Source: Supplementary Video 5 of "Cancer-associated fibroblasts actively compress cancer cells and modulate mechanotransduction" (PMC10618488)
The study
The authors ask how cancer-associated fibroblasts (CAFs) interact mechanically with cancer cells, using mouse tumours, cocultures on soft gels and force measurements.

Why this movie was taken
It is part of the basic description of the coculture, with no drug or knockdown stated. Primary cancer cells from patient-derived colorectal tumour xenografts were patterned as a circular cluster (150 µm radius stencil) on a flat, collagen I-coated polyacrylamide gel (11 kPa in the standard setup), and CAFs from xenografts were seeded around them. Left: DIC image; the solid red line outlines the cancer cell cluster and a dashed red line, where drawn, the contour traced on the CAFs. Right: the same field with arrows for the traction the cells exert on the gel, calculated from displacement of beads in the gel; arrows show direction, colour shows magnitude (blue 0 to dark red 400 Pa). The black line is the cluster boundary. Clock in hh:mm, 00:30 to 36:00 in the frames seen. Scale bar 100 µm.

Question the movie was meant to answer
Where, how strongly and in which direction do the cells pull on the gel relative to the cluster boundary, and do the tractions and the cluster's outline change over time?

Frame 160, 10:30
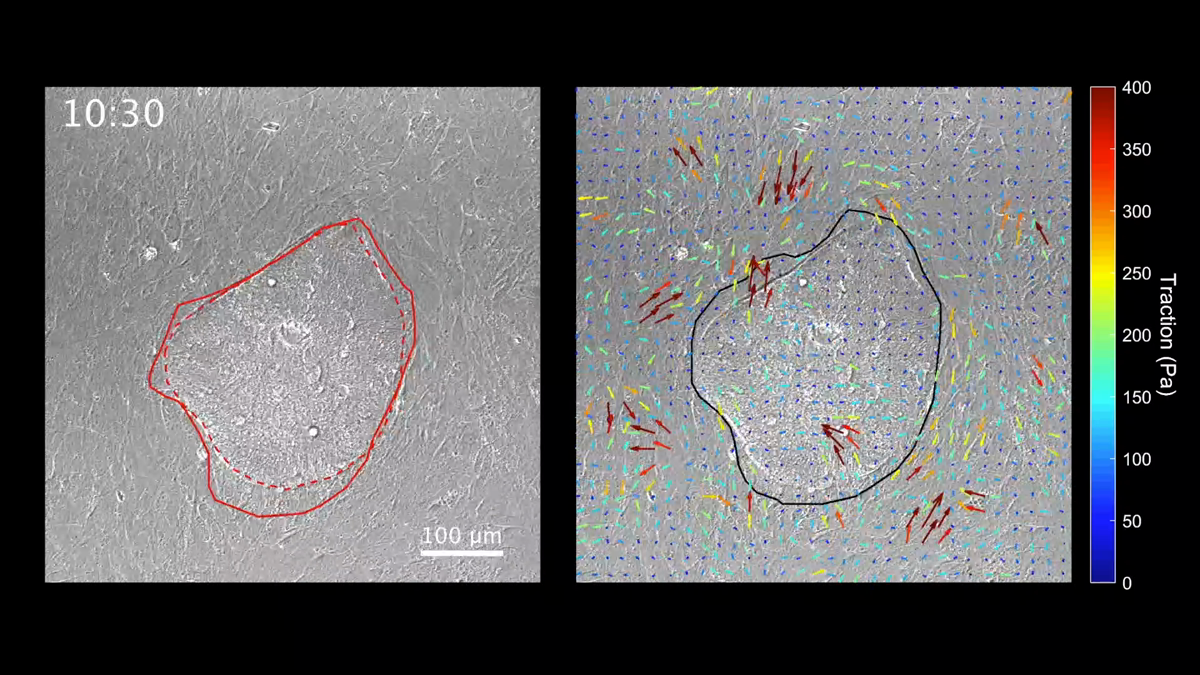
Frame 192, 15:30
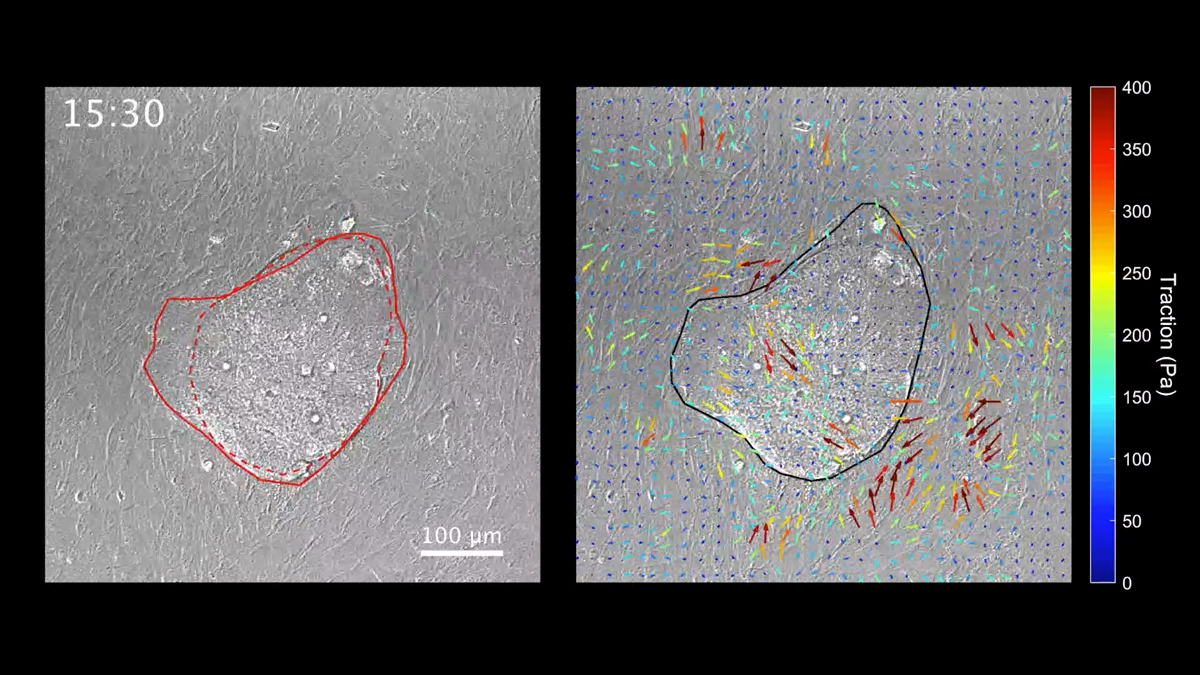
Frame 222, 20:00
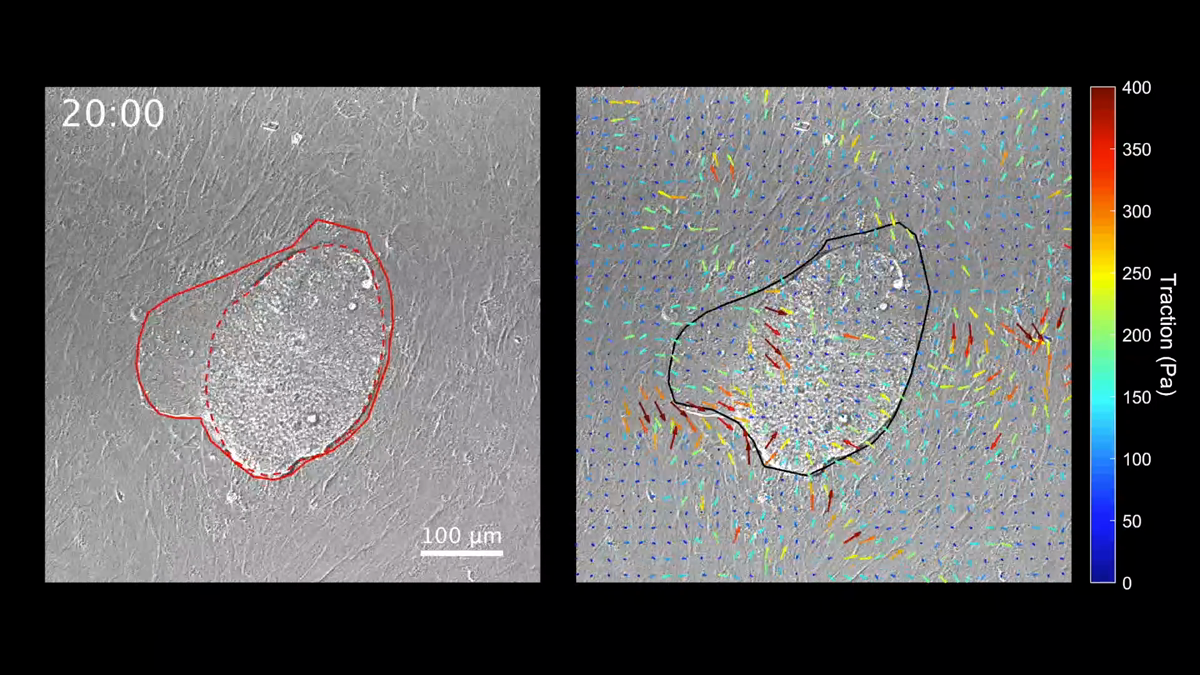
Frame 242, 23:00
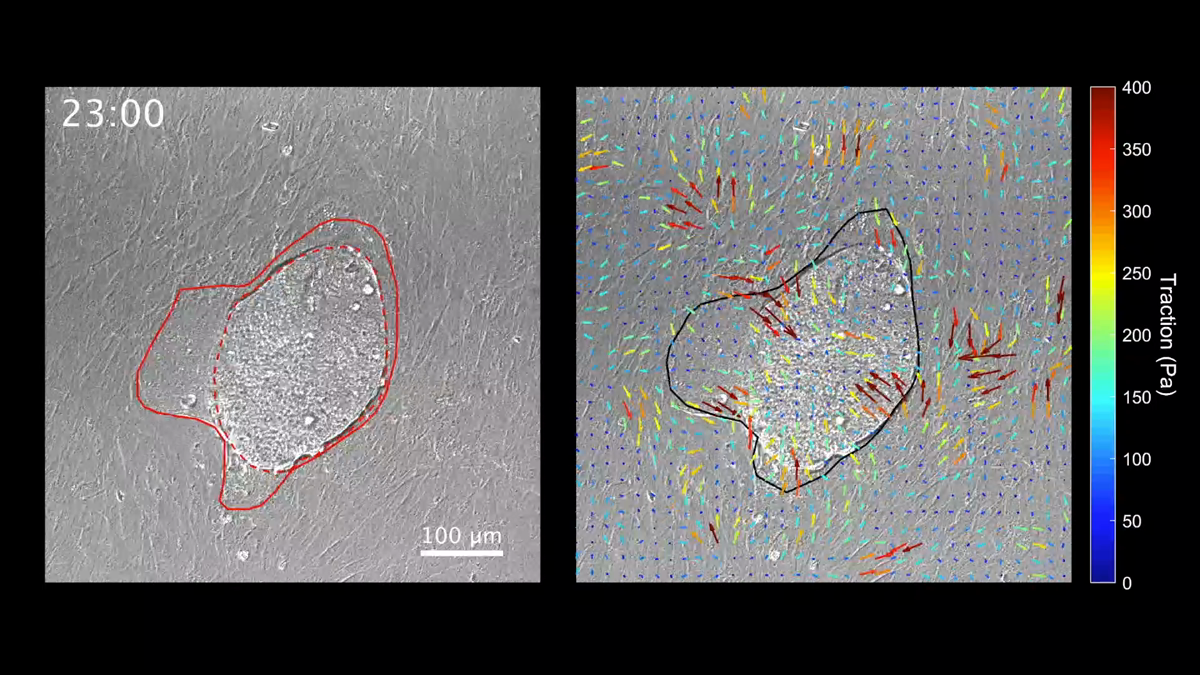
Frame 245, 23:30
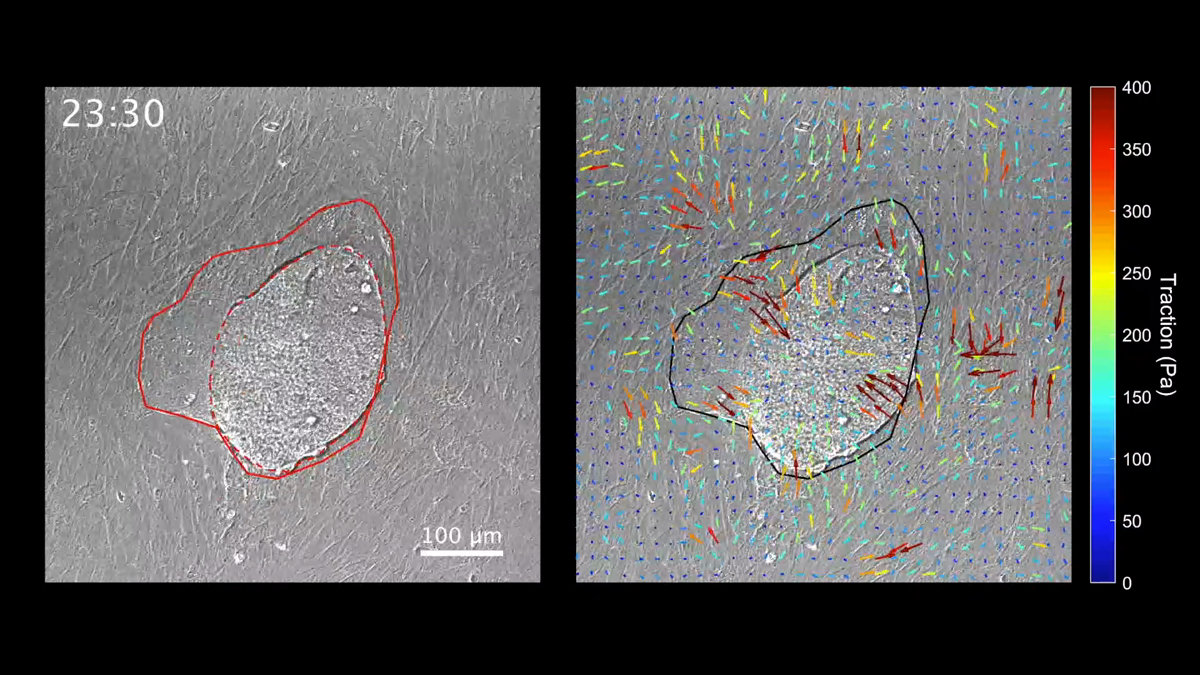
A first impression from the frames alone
A saturated convergent traction focus travels along the flank of the cluster through the outer CAFs. Seen: a compact patch of about 400 Pa sits outside the lower-right border at 11:30-13:30. It is displaced step by step along the right flank (14:30, 15:30, 16:30, 17:30, 18:30, 19:30) and reaches mid-flank by about 20:00-23:00, where it stays until about 29:00. By eye from the scale bar, the convergence point shifts about 100-150 µm between 14:30 and 23:00, roughly 15 µm/h. It keeps a similar form, with downward and cluster-directed arrows meeting at one point. The notes treat outer foci as appearing and fading locally and do not describe this path. Inference: a contractile CAF or small CAF group may migrate along the ring, or contraction may be handed from cell to cell as a slow wave. A moving focus could recruit or align CAFs into the ring. Successive unrelated foci could imitate movement, but the half-hourly to hourly positions look ordered.

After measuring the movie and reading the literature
Fibroblast pulling spots shift along a tumour cluster
In one field, strong pulling spots beside a tumour-cell cluster shift upward over about nine hours, but the shift combines fixed spots that fade or appear with one slowly creeping spot, and whether a single cell carries it is untested.

The tests that would decide the cause, labelled CAF tracks and a myosin or calcium reporter, cannot be run on this film, and the shift did not repeat: 0 of 4 fields in two other movies had a comparable track, though two of these fields offer only about six hours and one has almost no traction. All that follows concerns one flank of one field.

Fibroblasts round the tumour-cell cluster pull on the gel in compact patches. I decoded the arrows at all 73 half-hourly points and made kymographs. The upward shift is there: the hot band moves from about 530 µm from the top at 14 h to 370 µm at 19 h and 340 µm at 22 h, and a straight line gives 17 µm/h. Stage drift is under half a pixel.

The evidence is against one object making the whole journey. At 14:30 the focus is an upper group pulling down-left and a lower group pulling up-right; the lower group stays put and fades. The inward maximum stays near 513 µm to 15:30, is at 398 µm half an hour later, then creeps at about 6-8 µm/h. The mid-flank site already held a pole from about 13 h. Convergence peaks coexist and step back. A tracker joined the full path in 0 of 10 settings, but did follow a creeping part of 66-81 µm.

Some results limit that reading. An injected moving patch was recovered in full in a quiet area but only as 87 of 127 µm on this flank. Models with a moving spot beat three fixed spots, and tie with four. Whether the creep is unusual is undecided: it ranks from 1st to 20th with the linking gate.

The likeliest reading is a relay of poles of neighbouring CAFs. A single CAF can make a convergent pattern of several hundred Pa by itself (Supplementary Fig. 7b). DIC correlation recovers imposed shifts of 5 and 10 µm/h, and finds only about 1-2.5 µm/h upward here, slower than the focus, though one cell could be missed. A wave has little specific support.

The authors ascribe tangential tractions to CAFs migrating round clusters, but their kymographs average over angle, so they neither show nor exclude this path. The nearest other paper opened, PMC4799373, reports tangential fibroblast migration round a closing gap. What is left as new is small: a local shift of traction, seen once.

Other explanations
(a) One migrating CAF or small group carries the focus throughout, about 24%. For: ordered shift, faint DIC streaks leaning the same way at x 385-400 px, by eye, and a DIC correlation peak of about -2.5 µm/h upward in that strip at 13-19 h. Against: that speed is below the 6-17 µm/h of the focus; over 13-23 h the peak is only -1.3 µm/h; correlations are low (0.08-0.13). Imposed shifts of 5 and 10 µm/h were recovered, so coherent movement of the whole strip at focus speed is unlikely, but one cell among many could be missed.
(b) Contraction handed on as a slow wave, about 8%. For: the best moving line scores 123 against a block-shuffle 99% limit of 109. Against: the shuffle also destroys plain persistence; slow lines score nearly as well (116 at -6, 100 at 0 µm/h); no repeat in other fields.
(c) Drift, display or TFM artefact, about 3%. Drift under 0.5 px; colour saturates at 400 Pa, hiding peak height, not position.

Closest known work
Nearest opened besides the source: PMC4799373. Fibroblasts at a gap edge in a 3D collagen microtissue migrate tangentially in both directions with uncorrelated neighbours. Same: tangential fibroblast movement round a closing edge. Differs: 3T3 cells, 3D gap, no traction focus followed beside cancer cells. PMC10618488 (source, opened): same film, tangential traction ascribed to CAF migration, averaged over angle. PMC13192779 (abstract only): single migrating fibroblasts switch traction states. PMC10869726 (abstract only): fibroblasts enwrap cancer spheroids under confinement. Left as new: only the local, time-resolved shift of traction in this one field. No travelling CAF traction focus was found in five searches.

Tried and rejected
DIC PIV: values scattered round zero, low correlation, no control; uninformative. Polar map relative to the drawn boundary: segmentation failed, discarded, redone about a fixed centre. Straight-line fit rejected as proof of travel because it bridges a jump. My first claim that drift of this size is common all over the dish was withdrawn: the rank runs from 1st to 20th with the linking gate, and other fields have no such track.

